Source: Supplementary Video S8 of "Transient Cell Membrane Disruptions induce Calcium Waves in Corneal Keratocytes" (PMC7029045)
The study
The authors use a multiphoton laser to make a small, transient tear in the plasma membrane of one corneal stromal cell (keratocyte), in human or mouse cultures or in human corneal tissue, and image calcium in that cell and its neighbours under different media and drugs.

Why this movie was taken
It belongs to a set on mouse cells testing where the calcium comes from. Primary mouse corneal stromal cells in culture are in K-SFM, used as a calcium-free medium, with thapsigargin (1 µM, 1 h), which inhibits the calcium pump of the sarco/endoplasmic reticulum. The comparison is K-SFM with 1 mM calcium. Green is the calcium dye Cal-520-AM, brighter when cytosolic calcium rises. The red circle marks the laser target on the source cell (820 nm, single full-power pulse, region 9 µm across). Single panel, 20x objective, one scan per second, 50 scans. No clock or scale bar is printed; the frame of the laser pulse is not stated.

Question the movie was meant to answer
With no added extracellular calcium and thapsigargin present, does calcium signal change in the targeted cell or in other cells after the laser pulse, and if so when and where?

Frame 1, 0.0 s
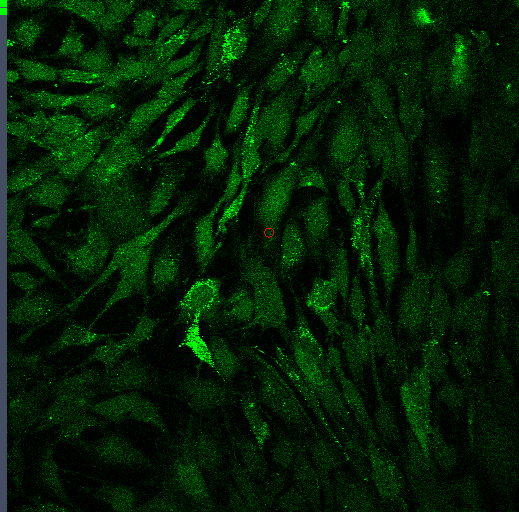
Corneal stromal cells (keratocytes) normally lie between the collagen layers of the cornea, which they maintain, and respond to injury. In this culture they form a crowded, partly aligned sheet of spindle-shaped and broader cells, many close enough to touch. Such cells normally keep cytosolic calcium very low: plasma-membrane pumps and exchangers expel it, while SERCA loads it into the endoplasmic reticulum. A membrane tear would usually let calcium flow in down a steep gradient, and store release could amplify the rise. Neighbours might then respond to ATP leaking from the wounded cell or to messengers passing through gap junctions. Here both main sources should be reduced: little calcium lies outside, and an hour of thapsigargin should have let the stores leak empty, although this frame cannot confirm that.

The cells look at rest, with Cal-520 weak and fairly even across most cell bodies, and no bright focus at the target, which sits at the dim lower end of an elongated cell. A few cells are brighter, including a rounded one with a granular rim around a smoother centre, probably its nucleus. That speckling suggests dye trapped in organelles, though raised calcium in stressed cells is possible. One frame cannot separate calcium level from dye loading, so these cells serve as their own baselines.

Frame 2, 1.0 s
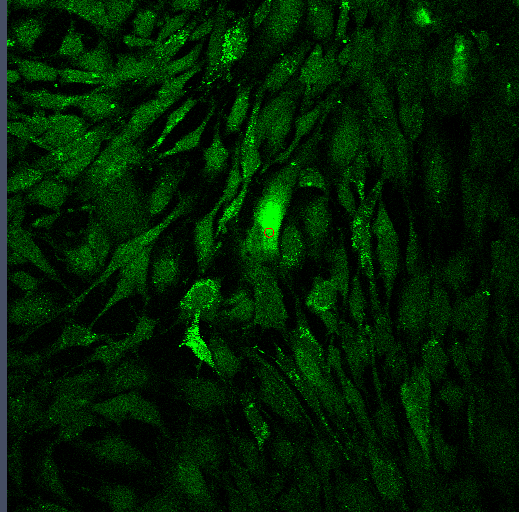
The targeted keratocyte has been wounded, and its cytosolic calcium has jumped within one scan, although calcium outside is scarce and SERCA is blocked. Cal-520 saturates in the cell body beside the target and fades toward the far end, as expected if calcium enters or is released near the tear and has not yet evened out. The thin stretch on the other side of the target also brightens several-fold, so the target lies within the cell rather than at its end. Light from the pulse itself would not readily explain a signal that follows the cell's shape.

The source is open. Standard K-SFM elsewhere carries 0.09 mM calcium, though calcium-free versions exist (PMC4282442), and even traces would lie well above cytosolic levels. Mitochondria, lysosomes or incompletely emptied ER could also contribute.

A second response starts in the same scan. The cytoplasm flanking the target, almost invisible before, roughly doubles its Cal-520 signal at the end nearest the wound and fades into the resting body of a broad cell beyond. It may be a lobe of the wounded cell or the near end of an adjoining cell, reached through contacts or nicked by the same pulse. Other neighbours stay at baseline, so no wider spread is evident yet.

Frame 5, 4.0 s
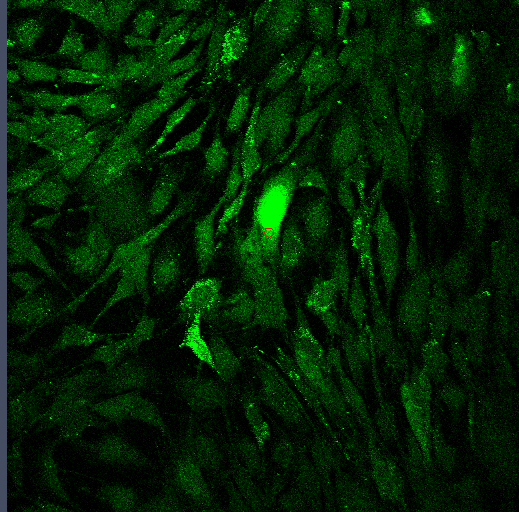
The rise is still growing inside the wounded keratocyte, with calcium spreading away from the tear faster than the cell can remove it. The saturated Cal-520 zone lengthens and widens step by step into an oval filling the thick middle of the cell, perhaps including the nucleus. Its edge advances roughly 12 µm in 3 s, judged from the 9 µm target. That pace fits buffered calcium diffusing from the wound end and needs no regenerative release from the ER, as expected with SERCA blocked, though continued leak from any organelle would look similar. Saturation hides the true peak.

The short stretch beyond the target dims slightly instead, probably because dye or calcium is escaping through the tear there, or because calcium is pumped out quickly in this thin part.

The flanking cytoplasm keeps gaining signal at its wound-side end, now about three times its starting level, while the broad body it leads into has not changed. Calcium is therefore building up locally where this region meets the wounded cell. Other adjacent cells show no rise beyond scan-to-scan flicker, so any ATP signal has not raised their calcium detectably.

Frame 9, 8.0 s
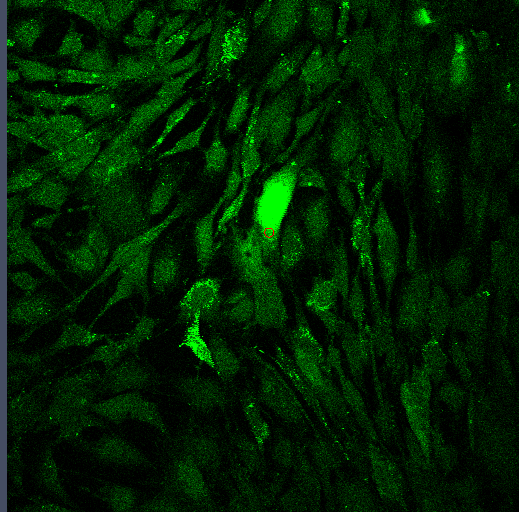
Calcium is now reaching the far end of the wounded keratocyte, but more slowly. The saturated Cal-520 zone lengthens by only a few micrometres in 4 s, while the dimmer zone ahead of it brightens until the tapered far end is outlined. Slowing with distance fits diffusion from a fading or limited source, and argues against a regenerative wave. Nothing is clearing yet in the cell body, as expected with SERCA blocked, though saturation would hide a modest decline. The stretch beyond the target keeps dimming, which still favours local loss of dye or calcium.

The flanking cytoplasm brightens clearly, to about four times its starting level nearest the wound and twice that level a little further along, making a small dark, vacuole-like spot stand out. The broad body beyond is still near baseline, so calcium, or dye carrying it, is moving into this region from its wound-side end. Its continuity with that broad body makes it look more like an adjoining cell. Entry through contacts fits this gradient, as would a nick from the same pulse; uniform residual store release fits less well. Other neighbours stay at baseline.

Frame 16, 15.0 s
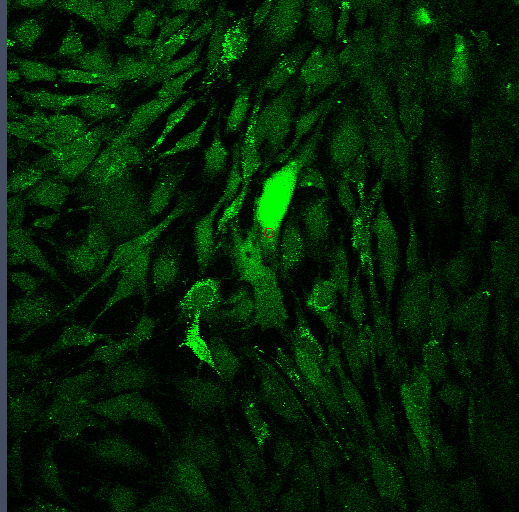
Calcium now fills the wounded keratocyte nearly to its far tip, while the wound end begins to ease. Saturated Cal-520 creeps into the tapered far end over these 7 s, as its edge next to the target narrows and pulls back slightly. This looks like redistribution along the cell with the supply near the tear falling, perhaps because the membrane is resealing, although dye escaping there would look similar. A tapering strip beyond the far tip starts to brighten too, probably this cell's own process filling by diffusion. The cell as a whole is not recovering: its middle stays saturated, consistent with blocked SERCA leaving slower plasma-membrane extrusion and mitochondria to clear the load.

In the flanking cytoplasm the end nearest the wound levels off, while the rise moves into the middle of the broad cell and leaves its far part almost unchanged. Such a graded, progressive fill suggests calcium or dye entering at one end and diffusing on. If this is a separate cell, gap junctions would explain it better than widespread ATP, but a shared nick remains possible. Other neighbours, including those just as close, stay at baseline.

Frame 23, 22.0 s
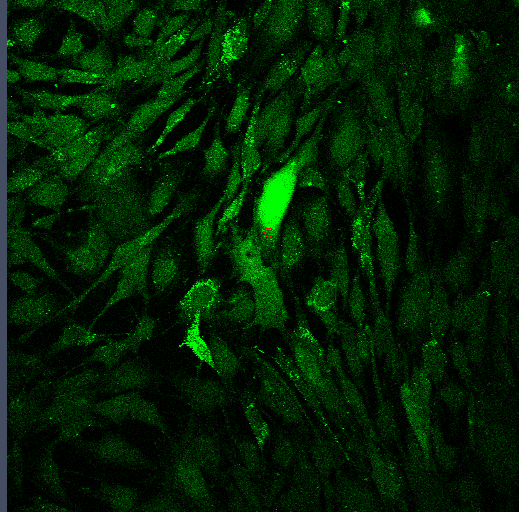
The wounded keratocyte has started to come down from its peak, most clearly at the wound end and along its thin side, while calcium still creeps outward at the far end. The saturated Cal-520 zone narrows gradually, and its margin on the side toward the flanking cell turns grainy, although the thick middle stays saturated. With SERCA blocked, plasma-membrane extrusion and mitochondrial uptake probably do the clearing, helped by redistribution along the cell. Thin margins have more membrane per volume and also drop below saturation first. Dye loss through a still-leaky tear could look similar, so this does not prove resealing.

Beyond the far tip, the tapering strip brightens further, probably this cell's own process still filling by diffusion, though it could be an adjoining cell.

The flanking cell is still filling from one end. Its wound-side end is steady, suggesting that input there roughly balances removal and onward flow, but the signal keeps climbing in its middle and begins to rise in its far part. Other neighbours remain at baseline 22 s into the movie, which still argues against a widespread ATP-driven response.

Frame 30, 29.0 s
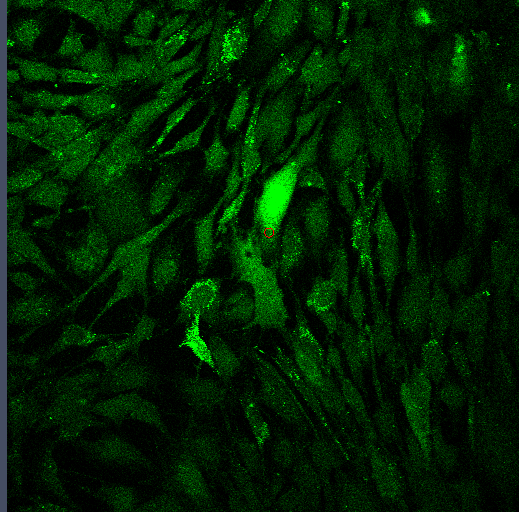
The wounded keratocyte is now clearing calcium faster than it gains it along most of its length. Saturated Cal-520 shrinks steadily to a core in the thick middle, as the wound end and both flanks turn grainy. The far end, still filling earlier, also begins to drop below saturation, while the strip beyond its tip gains nothing further. A decline at both ends fits removal across the whole cell better than redistribution alone. With SERCA blocked, plasma-membrane extrusion is the likely main route, helped by mitochondria. The core may lag because it is thick and probably contains the nucleus, which must lose calcium through the cytoplasm.

Strong Cal-520 retention argues against gross rupture and suggests that the tear is small or resealed, though slow dye leakage could add to the dimming. The unwounded sheet barely fades, so bleaching by routine scanning is minor.

The flanking cell keeps filling toward its far end even as its wound-side end stops rising. At any one place the signal takes 10 s or more to climb, too gradual for a regenerative calcium wave and suited to diffusion. Other neighbours stay at baseline, so no delayed wave has appeared.

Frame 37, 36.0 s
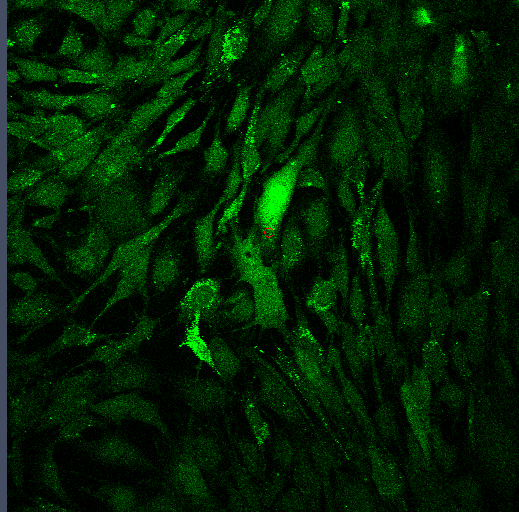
The wounded keratocyte keeps clearing calcium, smoothly and slowly, with no sign of a second influx or renewed release. Saturated Cal-520 shrinks to a grainy core in the thick middle, while the wound end and tapered far end fall further, yet the whole body remains far above its starting level. With SERCA blocked, removal probably rests on plasma-membrane pumps and exchangers, with mitochondria taking up some of the load. The core outlasts the margins, as expected where the cell is thick. It could include the nucleus, but no nuclear outline separates from the cytoplasm, so that remains a guess.

The stretch beyond the target, which lit up strongly at wounding, has fallen most of the way back but is still slightly brighter than before the wound. Calcium removal from a thin part of the cell could explain this, although local dye loss may have sped the fall.

The flanking cell gains only a little more, now mainly at its far end, while its wound-side end is no brighter. Its signal is therefore evening out along its length. Other neighbours still show no response.

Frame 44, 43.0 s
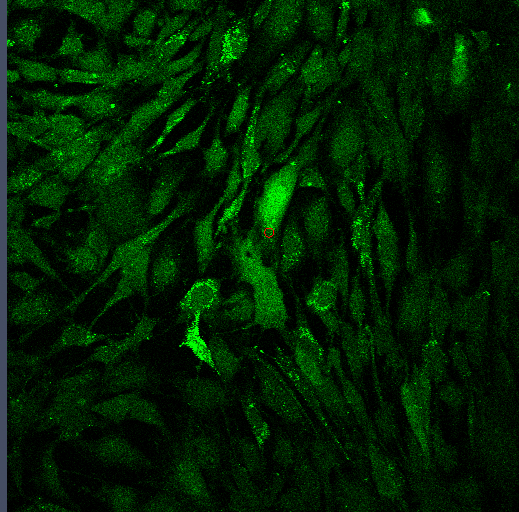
The wounded keratocyte is still clearing its calcium load, now even in its thick middle, but recovery is far from complete. The core has mostly dropped below Cal-520 saturation into a grainy gradient over these 7 s, so the fall there can now be seen directly. The strip beyond the far tip also dims, supporting the idea that it is this cell's own process, filled by diffusion and now emptying. The decline is smooth, with no rebound, so no fresh influx or store release is evident. More than 40 s of raised calcium fits removal without SERCA, though slow release of calcium from mitochondria or other buffers could prolong it too.

The cell keeps its outline and much of its dye, without visible rounding or blebbing, which suggests it is surviving so far but does not prove resealing.

The flanking cell has nearly evened out: its far part reaches a plateau as its wound-side end starts to fall, so supply from that end is probably waning. Other neighbours change no more than scan-to-scan flicker. The response therefore remains confined to the wounded cell and, probably, one adjoining cell.

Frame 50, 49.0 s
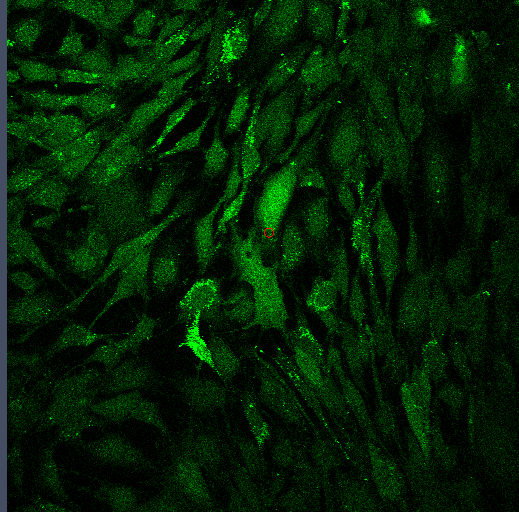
The wounded keratocyte is still slowly lowering its calcium when the movie ends. Its thick core fades further over these 6 s, leaving a grainy body with almost no saturated Cal-520, yet it remains clearly above its starting level. The decline is still smooth, as expected from plasma-membrane extrusion working without SERCA. Slow dye loss may contribute, but the unwounded sheet has lost only a few per cent of its signal, so bleaching is minor. The body keeps its outline, but whether the tear has resealed remains untested.

The flanking cell holds its raised signal nearly evenly along its length, still best explained by slow, local transfer from the wounded cell, though direct injury is not excluded. Elsewhere the sheet looks as it did before the wound.

Wounding therefore raised calcium strongly in the target, despite thapsigargin and no added calcium, without a detectable wave through the wider sheet within 49 s. Trace entry and residual organelle release remain possible sources. In cultured astrocytes, thapsigargin likewise abolished the spreading wave but spared the rise in the mechanically stimulated cell (PMC5640625), so empty stores may explain the lack of spread here.

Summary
A keratocyte normally keeps cytosolic calcium very low, so a membrane tear lets calcium in, and release from the ER or signals to neighbours can extend the rise. Here, scarce outside calcium and thapsigargin should have weakened both sources. Even so, Cal-520 jumped in the targeted cell by 1 s. Its saturated zone spread quickly to 4 s, then more slowly, nearly reaching the far tip by 15 s. That slowing suits diffusion better than a regenerative wave. From about 17 to 22 s the signal began to fall smoothly, first at the wound end and thin margins, then in the thick middle, and was still above baseline at 49 s. Without SERCA, plasma-membrane extrusion and mitochondria probably did the clearing; dye loss may add to the dimming, but bleaching is minor. Cytoplasm flanking the target, probably an adjoining cell, also brightened from 1 s at its wound-side end. The rise then travelled slowly along that cell, reaching its far part only after about 20 to 30 s and evening out by about 43 s. Other neighbours showed no detectable response.

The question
Yes. Calcium signal rises strongly in the targeted cell, between the 0 and 1 s frames, beside the target. It spreads along the body by 4 to 15 s and declines from about 17 to 22 s until the end. One flanking region, probably another cell, responds from 1 s near the wound, fills progressively away from it and stays raised to 49 s. No wave reaches the wider sheet. In the companion movie of mouse cells in K-SFM alone, cells roughly 60 to 110 µm from the target brighten abruptly about 10 to 18 s into the movie, and with 1 mM calcium many cells respond. No such jumps occur here, which fits loss of ER release blocking the spread, although one movie per condition cannot prove it. The flank's identity and the target's calcium source stay open: trace entry and residual organelle release are both possible.

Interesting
1. One flanking cell fills from its wound-side end over more than 30 s, while equally close cells do not respond. This could mean selective gap-junction coupling, a shared laser nick, or an extension of the wounded cell, and dye itself may have moved. I am confident of the slow, directional fill but not its cause. A membrane label would settle the boundary; gap-junction blockers and injected tracer would test coupling.

2. The wounded cell takes more than 40 s to lower its calcium, and its thick middle clears last. In the K-SFM movie the source cell, less strongly lit, is near its starting level within about 15 s. Slow extrusion without SERCA could explain the difference, as could a bigger load, continued leak or organelle release. I am fairly sure of the order, but saturation hides the true kinetics. A low-affinity or ratiometric dye, with and without thapsigargin, EGTA or mitochondrial inhibitors, would separate these.

3. The stretch just beyond the target lights up at 1 s, then falls steadily almost to its starting level, while the cell body stays bright. Fast extrusion from a thin part or local dye loss could explain this; I have low confidence in either. A calcium-insensitive co-dye and a membrane-impermeant dye added at different delays would test loss and resealing.

